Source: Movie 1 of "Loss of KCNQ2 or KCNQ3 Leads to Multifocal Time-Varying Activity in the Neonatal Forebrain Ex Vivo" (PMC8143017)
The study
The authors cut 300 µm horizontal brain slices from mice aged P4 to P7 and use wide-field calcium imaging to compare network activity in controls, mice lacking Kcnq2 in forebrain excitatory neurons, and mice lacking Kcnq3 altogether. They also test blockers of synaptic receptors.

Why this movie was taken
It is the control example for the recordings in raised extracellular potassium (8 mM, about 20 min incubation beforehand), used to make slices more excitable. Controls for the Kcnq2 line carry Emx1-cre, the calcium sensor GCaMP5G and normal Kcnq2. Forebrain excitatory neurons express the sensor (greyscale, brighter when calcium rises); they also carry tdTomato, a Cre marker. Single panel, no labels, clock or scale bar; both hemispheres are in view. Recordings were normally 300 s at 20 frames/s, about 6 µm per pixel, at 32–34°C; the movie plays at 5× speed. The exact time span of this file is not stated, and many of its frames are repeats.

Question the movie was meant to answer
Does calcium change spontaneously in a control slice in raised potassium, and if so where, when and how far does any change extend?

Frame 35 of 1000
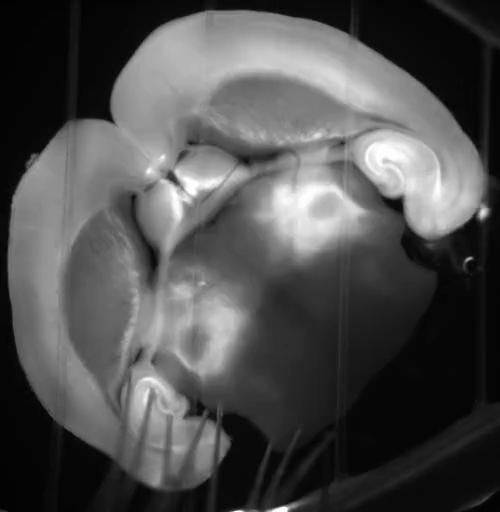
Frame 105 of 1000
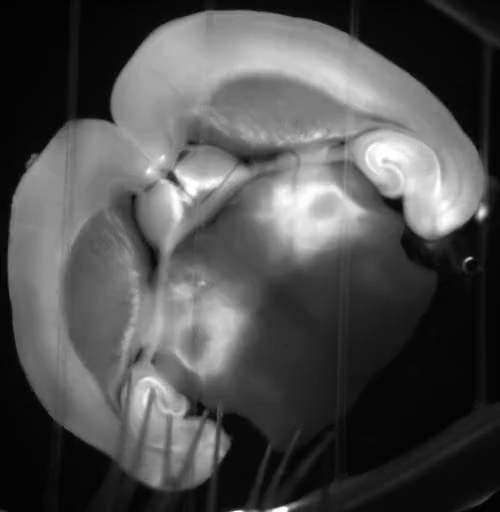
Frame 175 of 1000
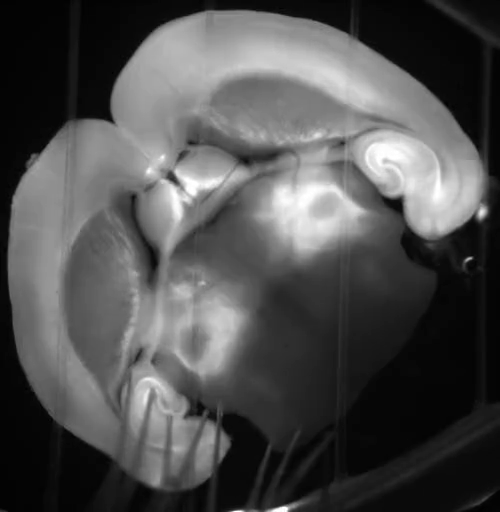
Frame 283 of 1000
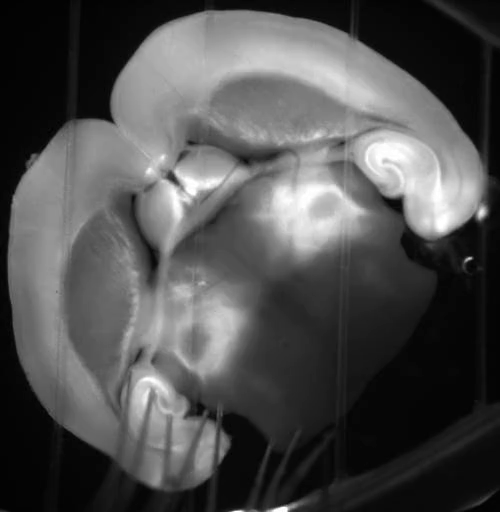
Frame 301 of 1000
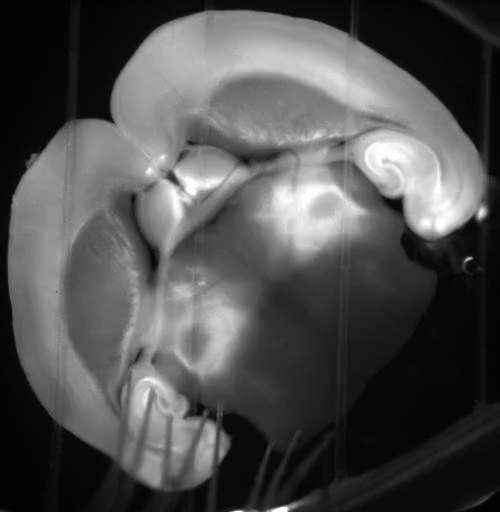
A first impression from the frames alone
CA3 burst rate appears to follow the activity state of entorhinal-type cortex on the same side. The notes treat CA3 as independent of cortex, but their peak frames suggest that cortex sets its tempo. On the free side, CA3 bursts about every 52 frames while pole and lateral cortex are active (29 to 343). During the cortical silence the intervals are 58, 62, then 104, 110 and 102, and they shorten to about 72, 54 and 56 after the cortex restarts. On the thread side, intervals average about 65 before the pole's long active state, about 49 during it, and about 124 then 60 after it ends. Both hemispheres shift the same way at different times, which a bath-wide drift cannot easily produce. Tonic entorhinal excitation that speeds an intrinsic CA3 generator would fit. The 102 to 110 intervals are also nearly twice the usual ones, so some bursts may be skipped or fall below detection. Against the idea, the free side keeps short intervals during its second rest (850 to 983) and for two intervals of the first, so any effect must be slow or partial. There are few intervals per state.

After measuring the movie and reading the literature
Hippocampal bursts loosely track same-side cortex activity
In the two hemispheres of one newborn-mouse brain slice, rhythmic bursts in hippocampal area CA3 tended to come faster while nearby cortex on the same side was active, but there are too few changes of state, the lags disagree between sides, and no other control slice was tested, so chance overlap with CA3's own slow drift cannot be ruled out.

The causal test, cutting or silencing the entorhinal path, cannot be run on these files, and no second control slice was available. What follows concerns two hemispheres of one slice.

What is seen. Both hippocampi give clean, repeated CA3 bursts, and the first reader's frame numbers hold up. Free intervals are about 40-63 frames until 463, then 104, 107, 103, then 71, 56, 56. Thread intervals are 67, 43, 77, 73, then 40-63 while the pole is on and off, then 127 and 60. Bursts are 5-15% changes against a reference moving about 0.3%; compression steps and repeated frames cannot create them.

The association. Intervals are shorter when same-side cortex is active (rho -0.49 and -0.48), with opposite signs across sides (+0.40, +0.21). Of 8 intervals of 65 frames or more, 7 lie mostly in same-side silence; but 5 of 12 mostly silent intervals are short. A joint shift test gives p about 0.03, stable across thresholds, for a pattern chosen from these data. Neither side passes alone, and removing three free intervals or one thread interval leaves non-significant correlations. The free burst rate also rises with the opposite cortex's activity.

Timing does not fit one simple drive. Free CA3 stays fast for about 100 frames after cortical silence begins and through the later rest; thread CA3 slows at once. Prior activity correlates with the next interval on the free side (-0.82) but not the thread side (-0.14), and later activity does too (-0.64). Bursts are not locked to cortical rises. No hidden event sits in the long free intervals (0 of 3).

I favour, at about 60%, an intrinsic CA3 generator whose rate wanders. Burst size grows with the preceding interval; free intervals are serially correlated, but thread intervals are not. The paper's control traces are mixed: in Fig. 2B the three complete CA3 epochs fall mostly outside posterior epochs, whereas in Fig. 10B two of three coincide roughly with posterior bumps, and Figs 4B, 6B and 8B show some shared grouping. If a file frame is a twentieth of a second (inferred), the clip covers less than one slow CA3 cycle.

No other movie supports the effect (0 of 3): Movie 4 shows no relation, and Movies 2 and 3 cannot test it. The paper prints paired traces but, in the passages read, does not analyse this. The nearest opened paper found adult interictal rate unchanged by removing entorhinal cortex; neonatal entorhinal drive of hippocampal events is known. The timings are real; the cause is undecided.

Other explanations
1. Same-side entorhinal excitation paces CA3 (about 20%). FOR: same-side negative and opposite-side positive correlations; 7 of 8 long intervals lie mostly in silence; free slowing follows the cortical stop and ends near the restart at 773. AGAINST: free CA3 keeps short intervals (62, 63) for about 100 frames after 357 and (56, 56) through the rest 847-983, while thread CA3 slows with no lag; one silent thread interval is 43; prior activity fails on the thread side. In adult low-magnesium slices interictal rate is 0.24 Hz with entorhinal cortex and 0.23 Hz without (PMC3960561, n=5 each).
2. Hippocampus influences cortex, or shared same-side excitability drives both (about 15%). FOR: 3 of 6 cortical starts after silence fall within 5 frames of a CA3 burst (773, 281, 899). AGAINST: 3 of 6 do not (983, 73, 433: 22, 15 and 11 frames); locking over all rises is not significant.
3. Missed or subthreshold bursts explain the 102-110 intervals (about 3%): 0 of 3 show a hidden event. A true failure to ignite would look like slowing and is not excluded.
4. Imaging artefact, scatter or repeated frames (about 2%): bursts have CA3 shape and the reference is flat.

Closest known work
Nearest by question, PMC3960561 (opened): adult mouse low-Mg slices with and without entorhinal cortex; CA3-initiated interictal rate unchanged (0.24 vs 0.23 Hz), entorhinal cortex needed only for ictal discharges. Same circuit, similar rate; differs in age, drug and in removing cortex instead of following its states. What would be left as new is a seconds-scale, same-side covariation of CA3 interval with cortical state in a neonatal slice, seen in 1 slice and not established. PMC7069380 (opened): adult hippocampal-entorhinal slices; drug-induced CA3-origin synchrony needs an intact entorhinal connection. PMC11082381 (opened): neonatal rat in vivo, entorhinal potentials precede early sharp waves event by event; it cites entorhinal activity persisting after cutting from hippocampus. PMC5487389 (opened): neonatal CA3 bursts are followed by an afterhyperpolarisation peaking about 0.7 s later, briefer than these intervals. Abstract only: PMC9275824 (adult UP states hyperpolarise CA3, opposite sign); PMC6374346 (bilateral early sharp waves are synchronous in vivo, unlike here). Ten searches found no paper on neonatal CA3 interval by same-side cortical state; they cover open papers only.

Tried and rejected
Hidden bursts in long free intervals: 0 of 3. Locking of single bursts to cortical rises: not significant in any of 4 regions. Threshold dependence: correlation survives 1.5-8%, though the free arc ROI is weaker (-0.31 to -0.48) and thread falls to -0.31 at 8%. One common bath drift: the two CA3 rates are anticorrelated (-0.36), which rejects a common drift but not independent ones. Compression and brightness steps: too small. Other free-side cortex silent between 357 and 773: box medians change about 1%, but maxima include slice edges, so a small active patch is not excluded. Movie 4: no relation.

